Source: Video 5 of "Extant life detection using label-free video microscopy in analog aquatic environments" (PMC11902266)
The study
The authors take a field digital holographic microscope to extreme watery and icy sites (seawater, sea ice brine, cryopeg brine, springs, glacier caves) and test whether motion, shape and optical properties can be used to recognise living microbes.

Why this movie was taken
It is one of the in situ recordings from the seawater and sea ice sites, here Nuuk (Malene Bay), Greenland; the text cites it for sea ice brine, the salty liquid held in channels in the ice. The caption mentions no warming or added nutrient. There is no stain or fluorescent marker: 405 nm laser light makes holograms that are reconstructed by computer into grey images. In amplitude images, chlorophyll absorbs this light and looks dark; whether this movie shows amplitude or phase, and one depth or a projection, is not stated. Single panel. The number at top left runs from 0 to 135 over 136 frames, so it is probably a frame count. Acquisition was at most 15 frames per second; the real interval here is not stated. Scale bar 10 µm.

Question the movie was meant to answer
Does the brine contain cell-like objects, what do they look like, and is any movement active or only passive (drift, Brownian motion, sinking or floating)?

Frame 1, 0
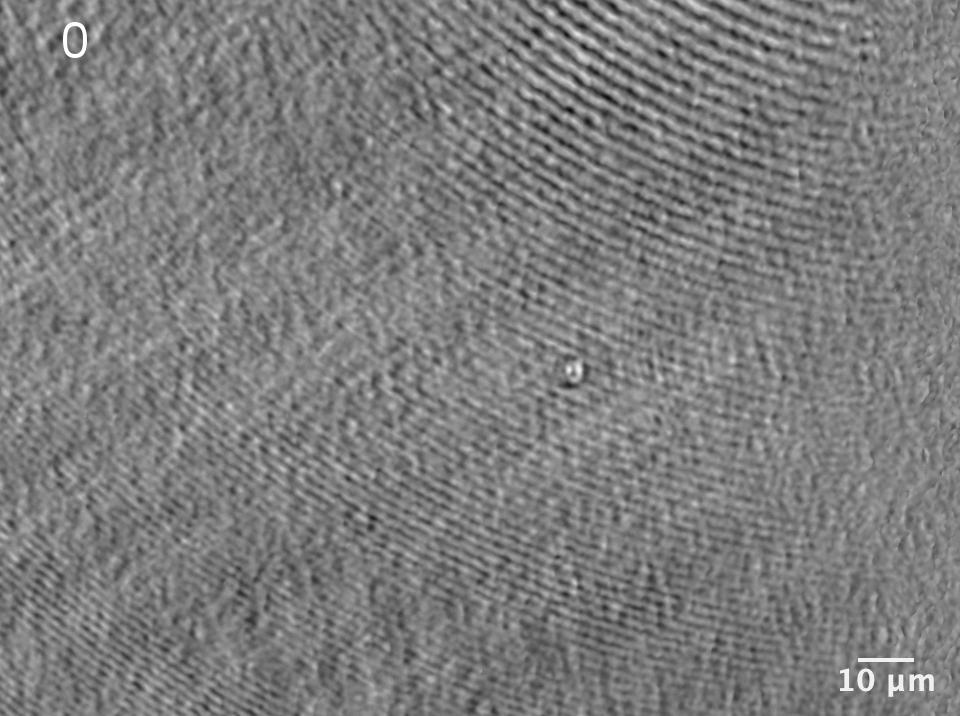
Sea ice brine is the salty liquid left in channels as seawater freezes, and microbes trapped there live in cold, concentrated salt. In other sea ice work these communities include bacteria, diatoms and small flagellates. Some of them swim by turning flagella, which cold, viscous brine slows, while non-motile cells are only jostled by Brownian motion, carried by flow, or sink or rise according to their density. The recording asks which of these behaviours the brine's particles show, without stain, warming or added food mentioned.

At the start, the brine holds one clear candidate cell: a compact, rounded body about 3–4 µm across including its dark rim, which diffraction may enlarge. It differs optically from the brine around it, with a bright, slightly uneven interior that could hint at internal structure. That size would suit a small eukaryote or a large bacterium, but a mineral grain or droplet could look similar. Its bright centre cannot settle whether it holds chlorophyll, since amplitude or phase is not stated. No flagellum is resolved, and a single frame says nothing about movement. Elsewhere, interference fringes could hide smaller or fainter bacteria, so the apparent scarcity of cells is not a count.

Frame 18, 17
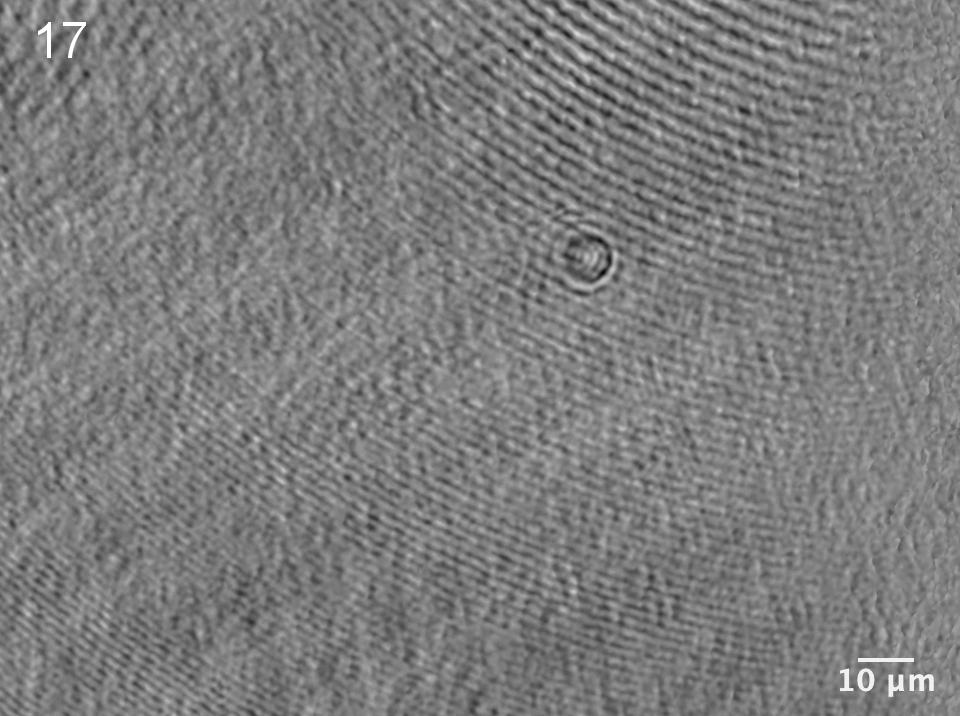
The candidate cell is probably swimming. It travels about 21 µm from its starting point in 17 frames, about six times its own width, and its path is uneven. It covers roughly 8 µm in the first three frames, slows, surges and veers sideways, then reverses near clock 14 and turns back about 4–5 µm by the end. Brownian motion should move a body this size only a fraction of a micrometre between frames at video rates, and sinking or floating should be steadier. Unsteady flow is harder to exclude, because no other clear particle is there to trace the brine.

The surges and the about-face fit a small flagellate or a large motile bacterium, with flagella too thin to resolve here, and make the grain or droplet reading less likely. Three images in this stretch are exact repeats of the one before, so momentary pauses cannot be read as real stops. At the fastest possible frame rate, the cell would average just under 30 µm/s along its path; a slower rate would lower that. Its spreading rings probably mean that it is also leaving the focal plane, rather than growing, so its path is likely three-dimensional.

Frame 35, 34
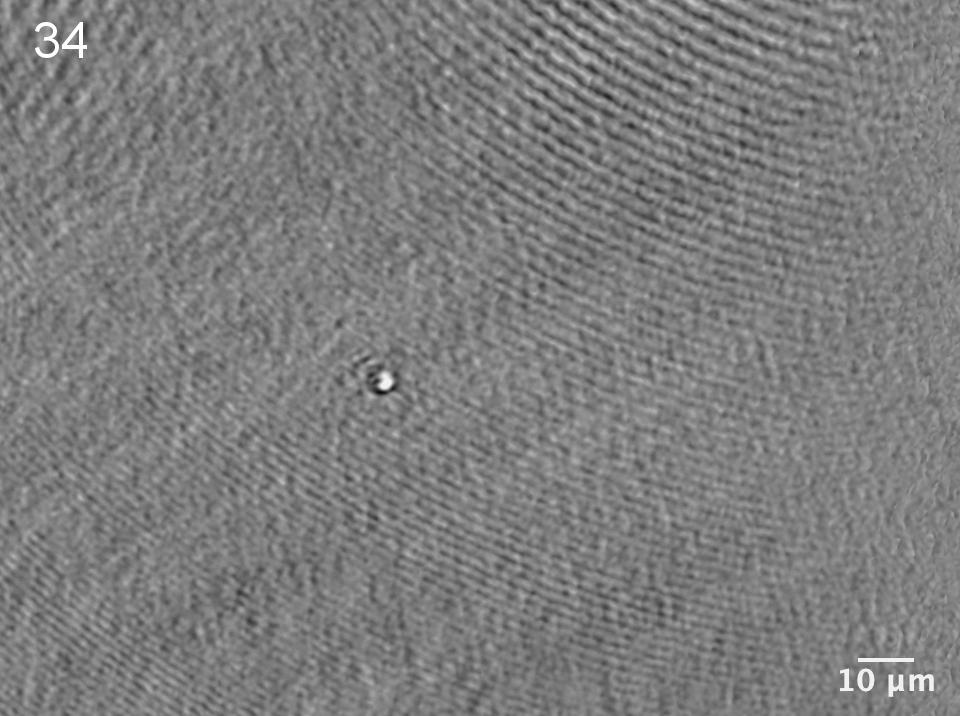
The probable swimmer now makes a long, directed run. It covers about 45 µm in 17 frames, twice its earlier net distance, on a nearly straight path with only slight bends. It picks up speed after the earlier turn, from about 2 µm per frame to roughly 3.5 µm per frame, and still makes a step of that size at the end. It seems to hesitate between clocks 31 and 33, but one image there is an exact repeat and the next is almost unmoved, so uneven recording could make a brief pause. At the fastest possible frame rate, the run would average near 40 µm/s, within the range known for small flagellates and fast marine bacteria.

Such persistence is far beyond Brownian motion, and acceleration after a turn does not suit steady sinking or rising. Sustained flagellar thrust is the likeliest cause, though a changing current could produce a similar run and still lacks a tracer to exclude it.

The cell's broad rings contract into a compact bright core, so it is probably returning toward focus rather than shrinking. Its shifting interior pattern might include rotation, but refocusing alone could explain it.

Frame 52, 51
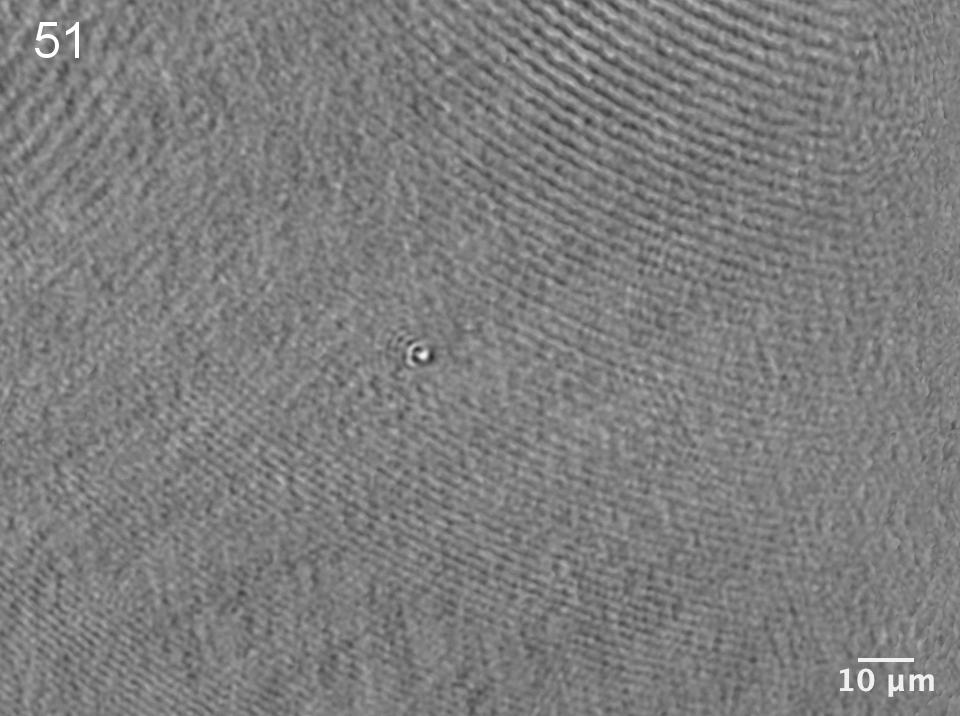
The probable swimmer gives up its long run and shuttles back and forth. It moves about 11 µm while slowing from roughly 2.3 to 1.4 µm per frame, then reverses around clock 40 and almost retraces its track. It speeds up to about 3.7 µm per frame, slows again near clock 48, and has turned back about 2 µm by the end. Of roughly 35 µm travelled, only about 8 µm remains as net displacement.

Inertia is negligible for a cell this small, so its slowing and reversal must come from changed thrust or moving brine. Marine bacteria elsewhere reverse by switching flagellar rotation, and flagellates can reverse or turn by changing their beat; either could keep a cell searching locally. However, near-retracing is also what sloshing brine would produce, so this interval makes swimming less certain than the earlier runs suggested.

The cell's interior briefly looks two-lobed, perhaps from rotation or internal structure, though refocusing could do the same.

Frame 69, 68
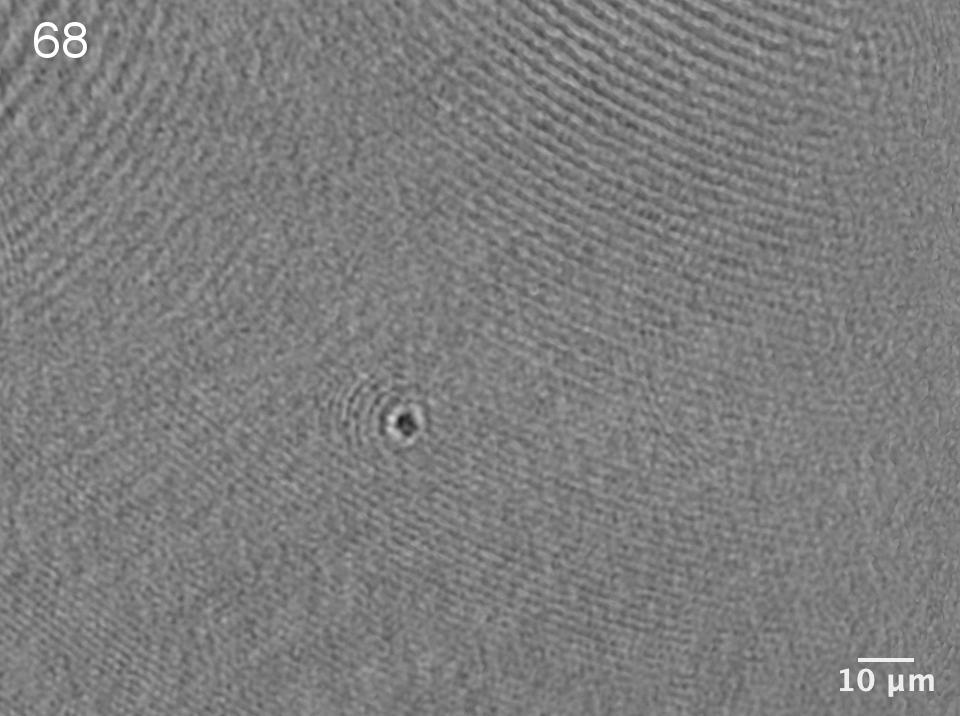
The probable swimmer starts another slower, mostly straight run and then reverses. It moves off at about 0.8 µm per frame, reaches roughly 1.5 µm per frame between clocks 54 and 60, and slows to less than 1 around clocks 61–64. It edges a few micrometres further and turns back near clock 66, recovering nearly 4 µm by the end and leaving about 13 µm of net displacement.

Its depth seems to reverse as well. The core changes from bright to dark near clock 56, then broadens and pales before sharpening again, and the cell at clock 68 nearly matches its position and appearance at clock 62. It has probably crossed focus, moved away from it and partly returned. The dark core therefore is not good evidence of chlorophyll.

Steep travel in depth would shorten the path seen from above, so the slow run need not mean weak thrust. A flagellar reversal or turn would explain the end of it. The uneven spacing of turns (about 40, 48–51 and 66) makes regular sloshing less likely, but irregular flow remains possible without a tracer.

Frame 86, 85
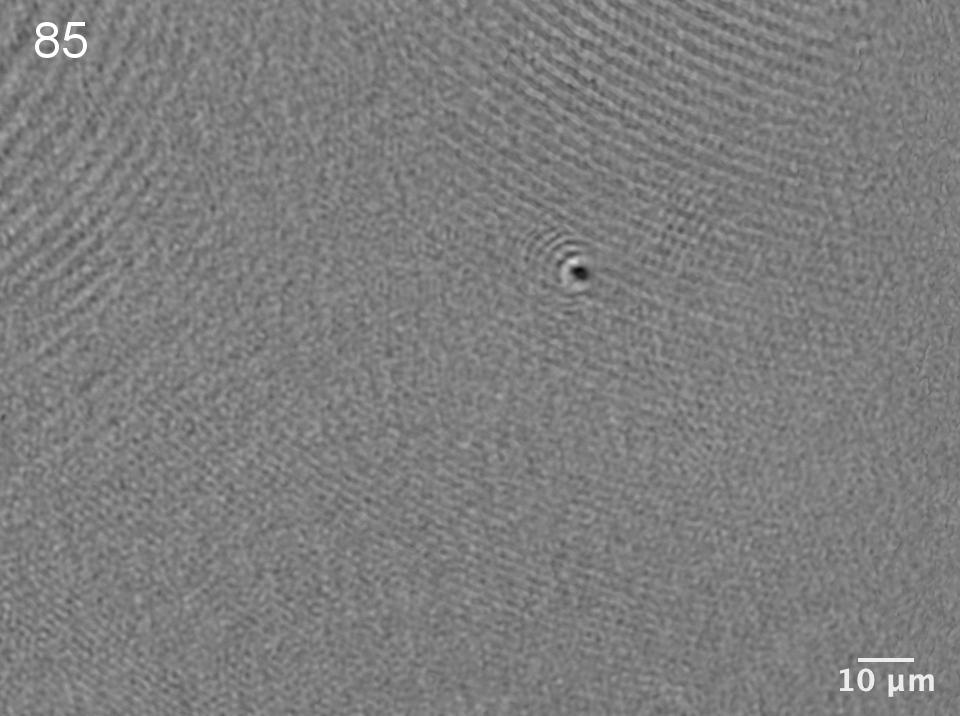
The probable swimmer turns its reversal near clock 66 into another long run, covering about 42 µm net along a path of roughly 46 µm. It gathers speed in stages, from about 2.4 µm per frame just after the turn to 2.6 in the middle and about 4 after clock 80. An apparent lull between clocks 76 and 79 includes one repeated image, so it is weaker evidence for a pulse of thrust. At the fastest possible frame rate the run averages about 40 µm/s, close to the earlier long run. Its heading swings by some 60° without a stop, a gradual curve unlike its abrupt reversals.

Alternating local shuttling with persistent runs would let a cell explore brine for food or light, though no target is visible. Flagellar thrust with some steering remains the best explanation; a curving, changing flow is still possible without a tracer.

The cell looks most compact near clocks 77–82, at about 2 µm, so the first 3–4 µm estimate was probably enlarged by defocus. Its rings stay on one side as it turns, so they are optical rather than flagella.

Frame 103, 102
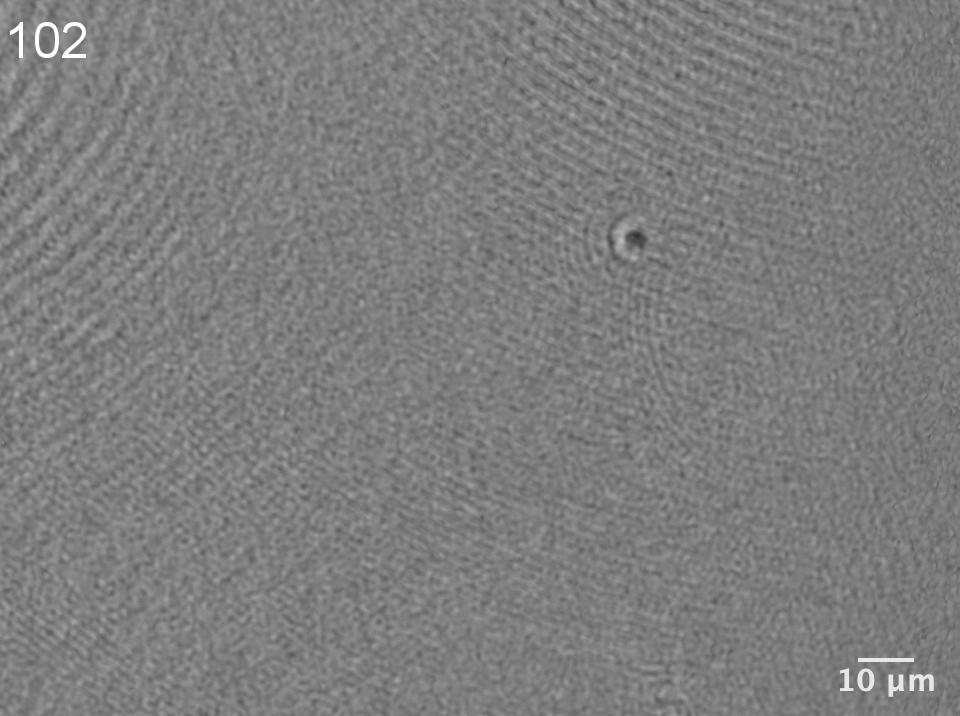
The probable swimmer ends its long run with a halt, reverses, and is halting again as the interval closes. It moves on at about 3–4 µm per frame, slows after clock 91, and stays within about 1 µm between clocks 94 and 98. Two images in that pause are exact repeats and the next step is an outsized 7.7 µm, so frames were probably lost and the true length of the halt is unknown. It then backs off at about 3.6 µm per frame, but shifts only 0.4 µm in the last step. About 12 µm net remains from roughly 40 µm travelled.

Its return diverges from its outbound track by about 20–25°, ending about 5 µm to one side. A reversal with reorientation, as in bacteria that change flagellar rotation or flagellates that change their beat, would fit; simple back-and-forth sloshing fits less well. The core broadens toward the stop and tightens afterward, so the cell probably reverses in depth too, as near clock 66.

A faint ringed feature near the edge of the view barely shifts during the return. If it is a second particle, it argues against bulk flow, but it could lie at another depth or be an interference artefact.

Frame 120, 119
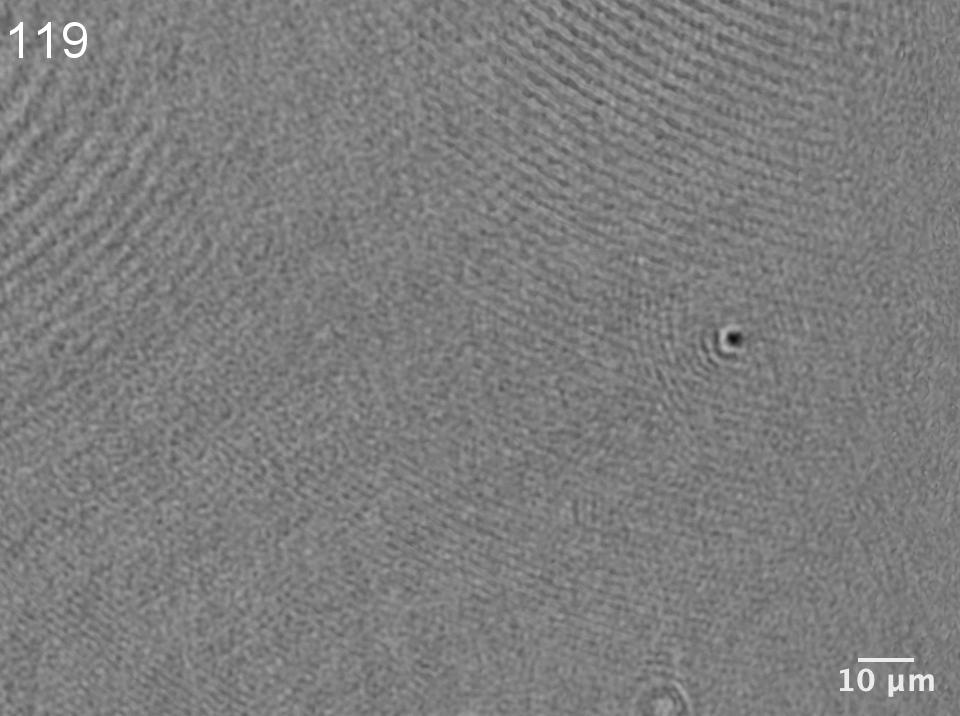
The probable swimmer reverses twice in this stretch. It first turns about-face at clock 102, so its latest run lasted only a few frames, and heads out again on a line about 25° away from the one it had just followed. This new run covers about 36 µm at roughly 3.3–3.7 µm per frame; a slow patch near clocks 105–107 includes one repeated image. It shifts only about 2 µm between clocks 113 and 117, reverses near 115, and heads back at about 3 µm per frame. Of roughly 47 µm travelled, about 26 µm remains as net displacement.

The cell moves nearly as fast in one direction as in the other, and its second return diverges from its outbound track by only about 10°. Many marine bacteria elsewhere swim this way, their single flagellum driving runs and near-180° reversals (PMC12173485). A flagellate changing its beat remains possible. The core turns briefly bright at clock 114, so this reversal happens close to focus.

The ringed feature near the edge of view grows clearer yet shifts only about 1.5 µm after clock 104, while the swimmer runs and reverses. If it is a suspended particle, bulk flow is now less likely; one stuck to the chamber wall or lying at another depth would be a poor tracer.

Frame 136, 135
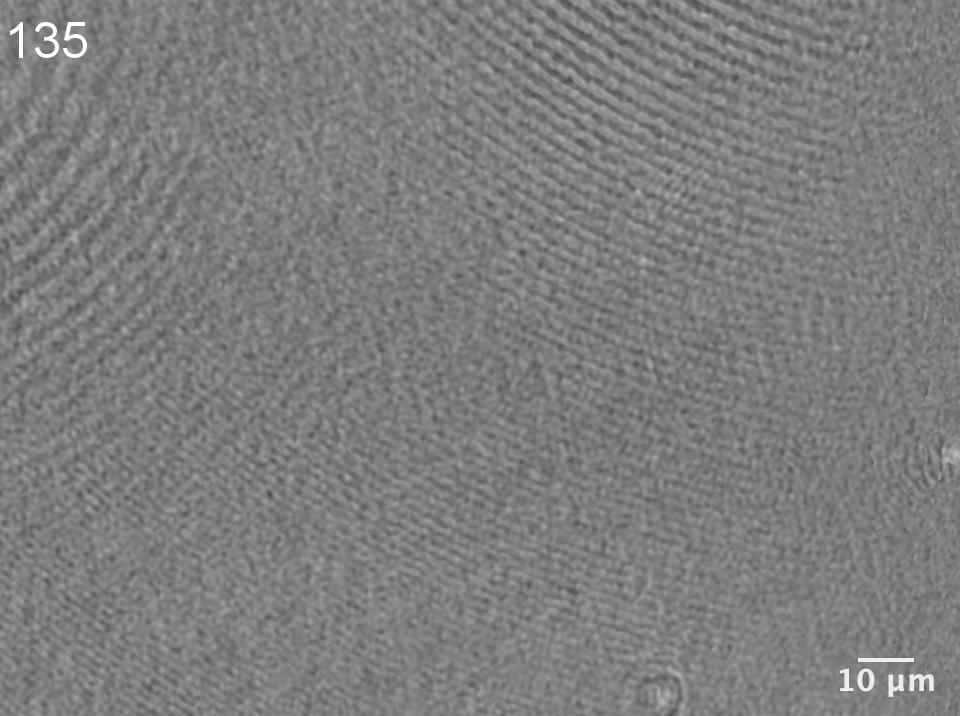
The probable swimmer reverses once more and makes its fastest run, reaching the edge of the view as the recording ends. After turning back near clock 122, at about 30° to its previous line, it covers about 50 µm in 13 frames. It reaches 5 µm per frame or more between clocks 124 and 127, then holds about 4 while curving gently by some 25°. At the fastest possible frame rate, that averages about 57 µm/s. Flagellates of about 2 µm reach such speeds elsewhere, such as Micromonas at about 59 µm/s and Cafeteria at about 95 (PMC6634970). Earlier field work in this bay's brine put the upper limit for motile eukaryotes near 50 µm/s and saw no bacteria swimming in unamended sackhole brine (PMC4728210), so a flagellate is somewhat favoured.

The ringed feature shifts only about 2.5 µm, and not along the cell's run. Unless it lies at another depth or touches the wall, that counts further against bulk flow, so flagellar swimming is the best reading of the whole recording.

The cell's dark core turns pale and then bright, probably as it crosses focus again, though rotation could contribute. With no flagella resolved, bacterium or flagellate remains open.

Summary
Sea ice brine is a cold, salty liquid in which a motile cell can search for food or light by alternating thrust and turning. This movie follows one probable swimmer, a compact body about 2 µm across at its sharpest (clocks 77–82). It starts unevenly, veers and reverses near clock 14 (0–17), then makes a directed run of about 45 µm (17–34). It then shuttles locally, reversing near clocks 40, 48–51 and 66. A curving run of about 42 µm follows (68–85), then a halt and reversal (94–98). After further reversals near 102, 115 and 122, it covers about 50 µm in its fastest run and reaches the edge of view by 135.

At this size inertia is negligible, so each change needs altered thrust or moving brine. Flagellar thrust is the best explanation, though no flagella are resolved. Changing rings and a core that switches between bright and dark suggest that the cell also moves in depth. They do not show growth or pigment.

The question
The movie answers partly. It shows one clear cell-like object, compact and rounded, with an interior pattern that changes with focus (0, 34, 68, 102). Its movement is probably active: long runs (17–34, 68–85, 122–135) far exceed Brownian motion, and about eight reversals do not suit steady sinking, floating or drift. A faint ringed feature, clearer by 135, shifts only a few micrometres while the cell runs and reverses. This argues against bulk flow, unless the feature lies at another depth, touches the wall or is an artefact. Cell type, chlorophyll and true speed remain unsettled, and one object says nothing about abundance. Earlier work in Malene Bay found motile eukaryotes in every brine but no bacteria swimming in unamended sackhole brine (PMC4728210). That leans toward a flagellate, though this cell is smaller than the 15–50 µm swimmers reported there.

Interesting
1. The cell repeatedly reverses with little reorientation (about 10° or less near 14, 40, 66 and 115; 20–30° near 96, 102 and 122) and moves at similar speed both ways. This could be bacterial run-reverse swimming, common among marine bacteria (PMC12173485), or a flagellate changing its beat. I am sure of the reversals, unsure of the mechanism. Three-dimensional tracking, flagellar staining and single-cell sequencing would test it.

2. The cell slows to about 0.7–1.6 µm per frame while it shuttles (46–66), then gathers speed to about 4 (81–85). Its thrust may fall during local search, or it may swim steeply in depth, which shortens the path seen from above; its focus changes strongly after clock 55. I am fairly sure of this slow phase. I do not trust shorter pulses, because 16 of the 136 images exactly repeat the one before and some frames seem to be missing after 98. Tracking depth in time-stamped holograms would separate the causes.

3. If frames came at 15 per second, the long runs average about 40–57 µm/s, near or above the roughly 50 µm/s upper limit seen in this bay's brine at subzero temperature. There, warming to +4 °C let bacteria reach 50 µm/s too (PMC4728210). The cell could be a cold-adapted flagellate, or the sample may have warmed. Confidence is low without timing and temperature. Measuring speed across controlled temperatures and salinities, with tracer beads, would test it.

